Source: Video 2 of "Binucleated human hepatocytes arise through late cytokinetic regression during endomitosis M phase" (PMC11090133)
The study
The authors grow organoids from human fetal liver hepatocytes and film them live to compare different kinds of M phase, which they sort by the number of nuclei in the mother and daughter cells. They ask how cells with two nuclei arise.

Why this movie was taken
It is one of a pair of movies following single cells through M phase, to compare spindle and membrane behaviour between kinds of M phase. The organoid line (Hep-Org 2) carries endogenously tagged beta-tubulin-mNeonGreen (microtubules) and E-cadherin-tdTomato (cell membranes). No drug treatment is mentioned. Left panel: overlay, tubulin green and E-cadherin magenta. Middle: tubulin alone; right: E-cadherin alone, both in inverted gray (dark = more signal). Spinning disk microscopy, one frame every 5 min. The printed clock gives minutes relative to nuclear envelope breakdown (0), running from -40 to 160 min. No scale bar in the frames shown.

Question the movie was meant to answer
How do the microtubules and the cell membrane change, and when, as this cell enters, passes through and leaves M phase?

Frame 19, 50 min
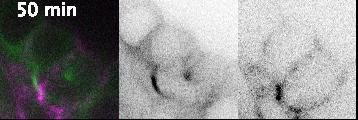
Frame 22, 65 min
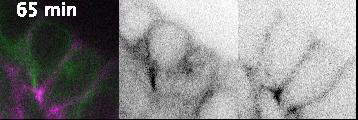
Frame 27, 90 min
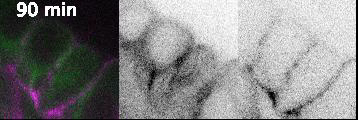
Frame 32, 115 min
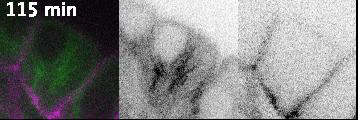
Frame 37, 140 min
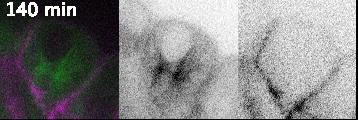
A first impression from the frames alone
A partition about an hour old unzips from its bridge end outward. Seen: E-cadherin lines the partition from 30 to 85 min. It then loses its innermost stretch at 90, leaves a short, still sharp and fairly dense segment at 95-100, a spot at the outer notch at 105, and nothing at 110 as the notch flattens. The loss runs opposite to the ingression noted at 25-30 min, so the last-closed end opens first. The surviving segment does not fade as it shortens. Inference: membrane is withdrawing from a failed bridge anchor, rather than the whole junction being endocytosed evenly. A lateral junction carrying E-cadherin evidently does not lock in cytokinesis. The background says the study asks how binucleate cells arise, so regression itself may be expected; the polarity and the lateness are the parts worth a second look.

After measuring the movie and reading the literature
New wall between sister cells peels off bridge
In the one liver cell filmed failing to divide, the new wall between its two halves lets go at the bridge end about an hour after forming, draws back outward and is gone within 20 minutes, which is largely what the authors themselves show and mark with an arrow.

A liver organoid cell separates its chromosomes, builds a wall between two halves, loses the wall and ends as one cell. The first reader noted that the wall vanishes from the bridge end outward. What cannot be tested comes first: this is one cell, one plane, with no membrane dye, z-stack or perturbation, and no second endomitosis movie.

The pixels agree with the observation in 1 of 1 such cell. E-cadherin lines the whole wall to 85 min. The stretch by the bridge thins at 90 and is at background at 95-100; an outer spot is left at 105 and nothing at 110. Neighbouring junction and field statistics stay level over those frames. In the canonical division a similar measurement finds a wall that persists to at least 175 min.

The loss is not a steady zip: release, a stall at 95-100, then about 35 pixels lost between frames. Meanwhile the residue brightens beyond simulated noise at 95 and 100, though not at 90. The wall patch moves 8.6 pixels outward in 10 min while nucleus and neighbours net under 2. Two bright beads seem to travel together, but only the 95-100 match is strong; an intact frame pair gave a false match as good as the 90-95 one, and the beads cannot be traced to 85. Total signal is steady to 100 min only if the inner anchor stretch, which does dim, is left out.

The best explanation is ordinary. A furrow is a fold whose tip encircles the bridge; when the tip lets go, the hole widens from the bridge. 'Opposite to ingression' is the reversal any regressing furrow would show, and 'unzips' misleads, because a paired wall withdraws toward the notch. Even endocytosis fits worse; tilt out of plane may contribute. The trigger is untested here. Table S1 lists 10 uM Y-27632 in Hep-Org expansion medium, a possible influence on late furrows that this movie cannot assess.

The paper reports most of this: the membrane disconnects from the midbody and regresses, half an hour to 2.5 h after furrowing. Fig. 2A shows this same cell, its arrow on the gap beside the bridge at 1:40. Fixed cells show the membrane off both sides of the midbody in 6 of 9 and one side in 3 of 9; Figs 3 and 4 map the proteins. A reviewer asked for finer views of regression.

Not found in the paper or in nine searches is how E-cadherin behaves during withdrawal. Resting on three frames of one cell, that is a lead only. Fast 3D imaging with a membrane marker would settle it.

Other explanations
1. Even endocytosis or shedding of E-cadherin from an intact wall (about 5%): against, end-first loss, brighter residue, outward displacement; not excluded for the final 100-110 min step without a dye. 2. Wall tilting or sliding out of this plane (about 10% as main cause, likelier as contributor to brightening and the abrupt end): for, planes are 4 um apart, one nucleus only is in plane late, authors call z resolution poor; against, nucleus and neighbours barely move along the wall axis and the cell ends with one outline. 3. Bleaching, scaling, spliced frames: rejected by steady reference junction and field statistics at 85-110 min. 4. Opening of the adhesion from the outer cleft inward: against, the outer end goes last. 5. Disassembly at the inner end without transport: disfavoured by the displacement, but bead identity between frames is inferred and only the 95-100 match is strong. 6. As upstream cause, untested: Table S1 lists Y-27632, which is established to inhibit Rho kinase, at 10 uM in Hep-Org expansion medium. It might weaken late furrows; whether it was present during filming is not stated in what I read, and most cells in the same lines divide normally.

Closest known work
Nearest: PMC11090133 (source, opened): same cell, same event, lateness, midbody release and the gap under its arrow. Left as new: only the in-plane kinetics and E-cadherin brightening and displacement during withdrawal, in 1 cell. PMC5125678 (opened in passages): furrow regression in TGFbeta-treated mouse hepatocytes by transmitted light; no junction marker on the regressing wall found. PMC13215057 (opened in passages): E-cadherin at the ingressing basal furrow and midbody of hepatic cells; no regression in those passages. PMC6702736 (abstract only): furrow regression in detached fibroblasts opposed by bridge septin. Lekomtsev 2012 and Kechad 2012 (not opened) are cited by the source for late regression on loss of membrane anchoring.

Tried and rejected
Notch depth from the tubulin outline: unstable landmark. Path-traced length: skips the inner 10 px and so misses the first gap at 90 min; replaced by a fixed axis. First kymograph's wide ridge search picked up the anchor. Profile correlation alone as proof of transport: an intact pair gave a false 12 px shift. First bulk-motion script failed on a library argument and was rerun. Scale bar unused: 50 um looks too large for these cells, so distances are in pixels.

